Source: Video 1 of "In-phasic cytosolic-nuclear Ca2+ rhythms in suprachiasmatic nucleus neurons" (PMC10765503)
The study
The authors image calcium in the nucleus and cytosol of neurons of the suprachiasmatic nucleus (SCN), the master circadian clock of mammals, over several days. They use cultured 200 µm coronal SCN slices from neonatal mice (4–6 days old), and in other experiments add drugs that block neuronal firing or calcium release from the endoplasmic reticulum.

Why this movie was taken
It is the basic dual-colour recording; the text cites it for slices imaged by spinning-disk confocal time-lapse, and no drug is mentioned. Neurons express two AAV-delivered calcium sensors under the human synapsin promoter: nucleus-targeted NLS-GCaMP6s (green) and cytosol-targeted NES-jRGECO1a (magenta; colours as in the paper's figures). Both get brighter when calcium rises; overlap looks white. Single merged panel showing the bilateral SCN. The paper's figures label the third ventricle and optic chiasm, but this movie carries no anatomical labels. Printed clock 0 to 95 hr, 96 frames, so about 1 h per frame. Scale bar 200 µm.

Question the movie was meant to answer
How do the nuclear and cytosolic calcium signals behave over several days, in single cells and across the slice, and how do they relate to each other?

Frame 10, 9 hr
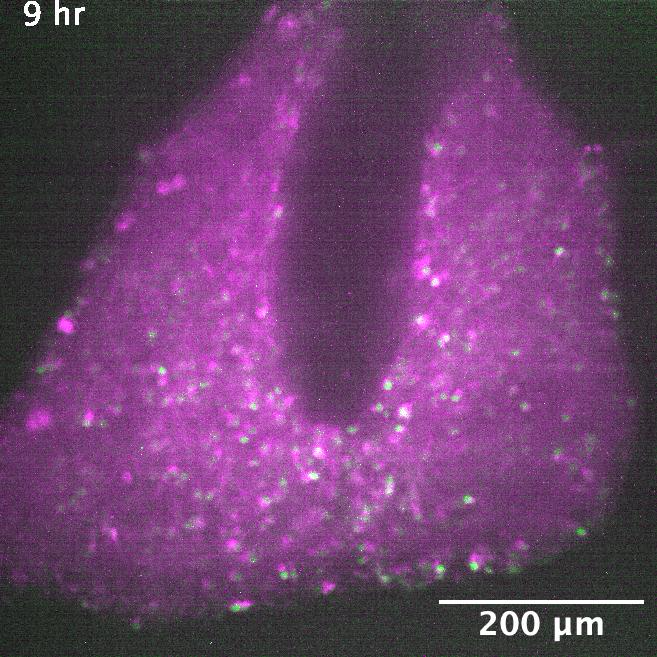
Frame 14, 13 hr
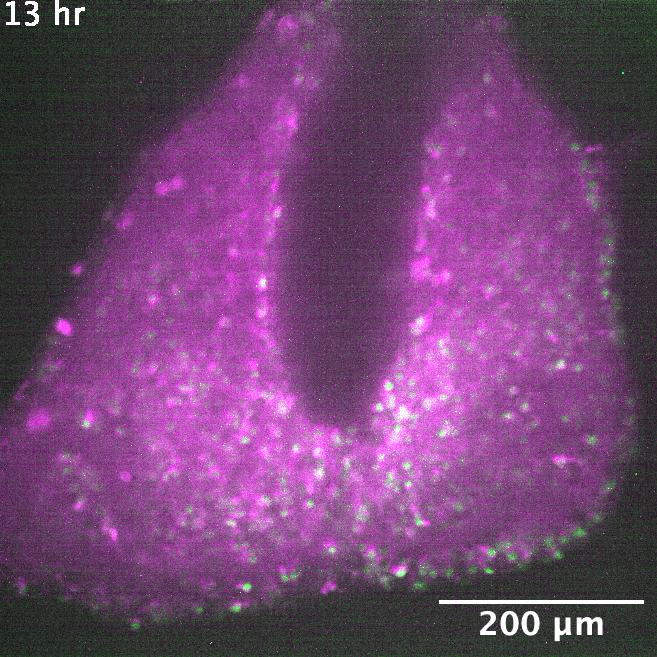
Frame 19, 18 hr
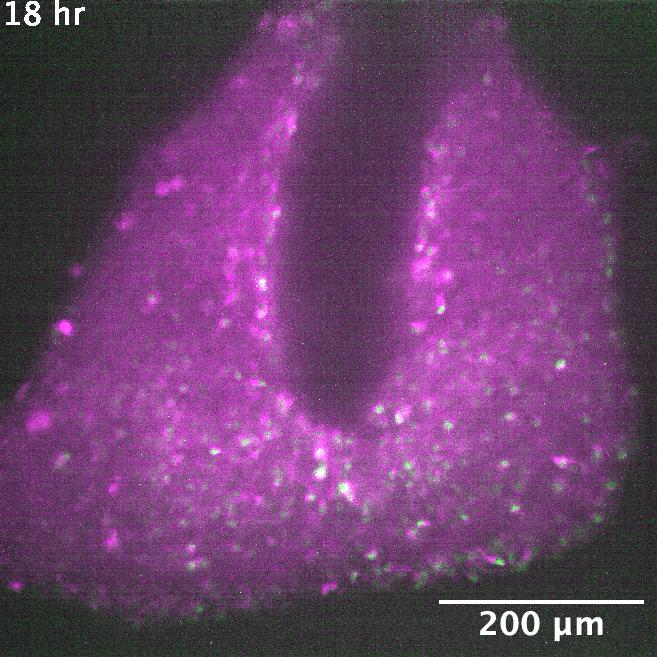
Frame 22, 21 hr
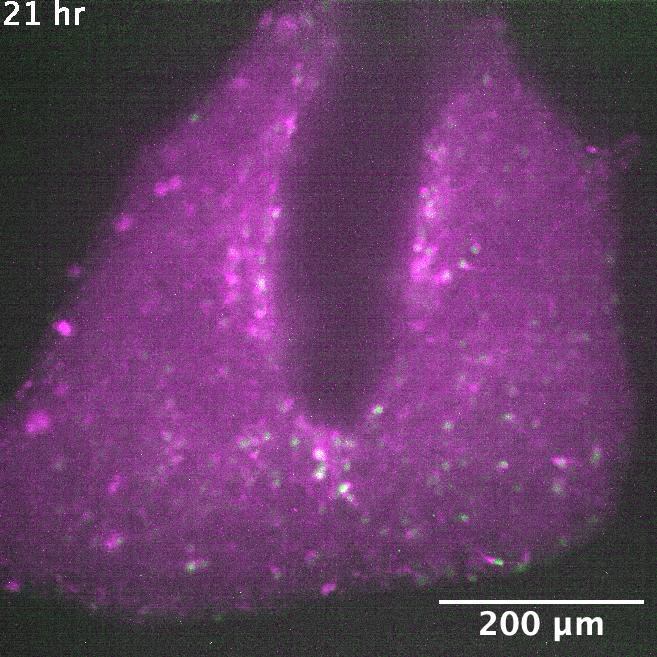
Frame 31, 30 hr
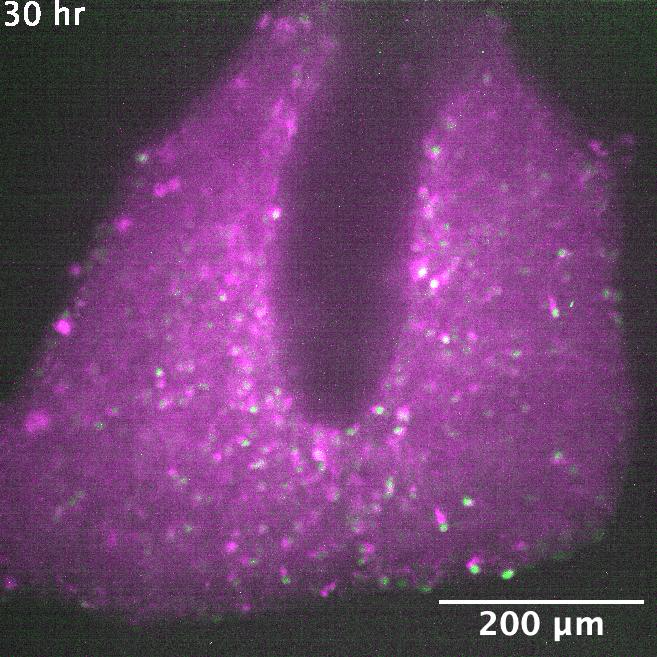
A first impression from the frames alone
A midline sub-floor pair slips later than the 23 h population, about one hour more per cycle. Seen: the upper-floor pair hands over at about 11-14, 35-37, 59-62 and 84-87 hr. The early member switches on near 7, 31, 57 and 80 hr and the late member near 14, 37, 62 and 86 hr. Both series average a little over 24 h, while the surrounding ventral tissue peaks near 14, 37, 60 and 83 hr and a lateral neuron exits exactly 23 h apart. The pair ends about 3 h later relative to the population than it began. My notes stressed the fixed order and missed this drift. Known: cells in a coupled SCN normally share one ensemble period. Inference: a small midline group may run slow and be only weakly held by the network, or may be settling to a new phase after slicing. Only three intervals at hourly sampling are available.

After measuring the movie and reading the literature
Two neighbouring clock neurons slip behind their slice
In one four-day movie, two touching neurons at the midline of a cultured brain clock switch on about an hour later each day than the tissue around them, but 21 of 369 timed cells fell behind and 25 ran ahead by at least a similar amount, so the pair belongs to the slow tail of a loosely timed population and does not mark a special midline group.

Two caveats first. There is one movie, and the population result rests on automatic pulse edges in 8-bit merged images; I did not run a per-cell comparison of the two channels.

Neurons of the SCN raise their calcium once a day, and a healthy slice is usually described as keeping fixed phase relations. The first reader noticed two touching neurons under the ventricle floor that seemed to run later each day.

The pixels bear this out. With the tissue's downward creep tracked, both nuclei show near-square daily pulses. The early cell switches on at 6.5, 30.5, 55.7 and 79.6 h and off at 11.6, 35.6, 59.6 and 84.6 h. The late cell switches on at 12.8, 36.2, 60.6 and 85.4 h. Ventral tissue peaks every 23.1 h. These three series slip 1.2 to 1.4 h per cycle, 3.4 to 3.9 h in all, though unevenly. Onset and offset of the early cell move together, so rising sensor level cannot explain it. A locked cell sampled hourly never gives such a slope in simulation. The nearby cytosolic signal slips too, by 2.7 to 3.3 h, with neuropil contamination.

A special midline group is not supported. Midline sub-floor cells have the same median period as other ventral cells (23.30 h, n=18; 23.35 h, n=223). The pair sits near the 90th percentile of 397 timed nuclei. Of 369 cells timed on both edges, 21 lag and 25 lead by at least 2.5 h over three cycles, so slips like the pair's are not rare, and this pair was chosen by eye. Its neat handover is no commoner between neighbours than between distant cells (2 of 516; 391 of 110,898).

Across 174 sharp-edged nuclei, displacement from the ensemble grows from 0.95 to 1.4 to 1.9 h over one, two and three cycles, as if timing errors are mostly carried forward. Against this, off edges and initial phase show mild pull-back, and overall spread grows only from 4.0 to 4.2 h. Whether cells have lasting slow periods or wander at random is open; so is the cause.

The nearest paper opened says relative phase does not drift in PER2 slices; another finds calcium phase in slices flexible. The source paper does not report or plot the slip. A test would be raw stacks of its other slices, longer recording, and a clock-gene reporter in the same cells. Verdict: a real drift in two cells, ordinary in kind.

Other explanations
1. Slow midline subgroup weakly held by the network (about 8%). For: nearby cells (343,488) and (322,509) also fit slow, 25.2 and 25.05 h. Against: midline median equals the rest and slow cells lie in both lobes.
2. Settling to a new phase (about 7%). Against: 10-14 days of culture after infection and 3-4 days in the dish before recording, and late-onset steps lengthen (23.4, 24.4, 24.9 h). For: transfer to the dish could itself perturb. Untested beyond 96 h.
3. Sensor accumulation or display gain (about 3% for early edges and late onset). Against: steps near-complete within 1-2 h, early pulse length kept, and brightening would advance onset. It may explain the lengthening late pulse: values clip near 255 and its baseline rises from 91 to 131.
4. Drift or focus artefact (about 3%). Against: spots tracked and neighbours in focus. No z-stack to test it.
5. One neuron seen at two positions (about 4%). Against: about 6 µm jump each day and cytoplasm on different sides. Not excluded without 3D.

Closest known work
Nearest: PMC8431825 (opened), PER2::LUC slices with small groups stably out of phase with neighbours ("phaseoids"); it states, citing Yamaguchi 2003, that relative phase does not drift. Same: odd phases side by side. Left as new: here two named cells' phase moves, in calcium, in one slice.
PMC9543151 (opened): single-cell period variability in SCN explants from half-maximum rising edges over three cycles. Same measure; PER2::LUC and a light-shift question. I did not see its control values, so the size here cannot be compared.
PMC5562299 (opened): single-cell calcium and PER2 in slices; calcium phasing flexible and network-modulated. Closest sensor.
PMC9578605 (opened): rat short- and long-period regions that separate under forskolin; vehicle grids almost identical. Regional and drug-revealed.
PMC3162606 (opened): spatial phase fluctuation stable, attributed to period differences between neurons.
PMC6301697 (opened): wild-type slices completely synchronised, sharp period distribution.
PMC3017566 (opened): regional phases largely maintained over three cycles.
PMC9896879 (opened): out-of-phase neurons in vivo.

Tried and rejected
Midline cells slower than other ventral cells: no (23.30 h, n=18, against 23.35 h, n=223, p=0.71; magenta 23.43 against 23.30 h, p=0.27).
Neighbours share a period: correlation 0.06 below 25 px.
Off-to-on handover enriched among touching cells: 2 of 516 ordered pairs below 15 px against 391 of 110,898 distant ones, 0.39% and 0.35%, so the handover is not evidence of coupling. The strict criterion missed this pair itself: the late cell's fourth pulse does not end, and automatic gaps reach 1.9 h.
Later cells are slower: correlation -0.19, no.
Hourly sampling alone: excluded.

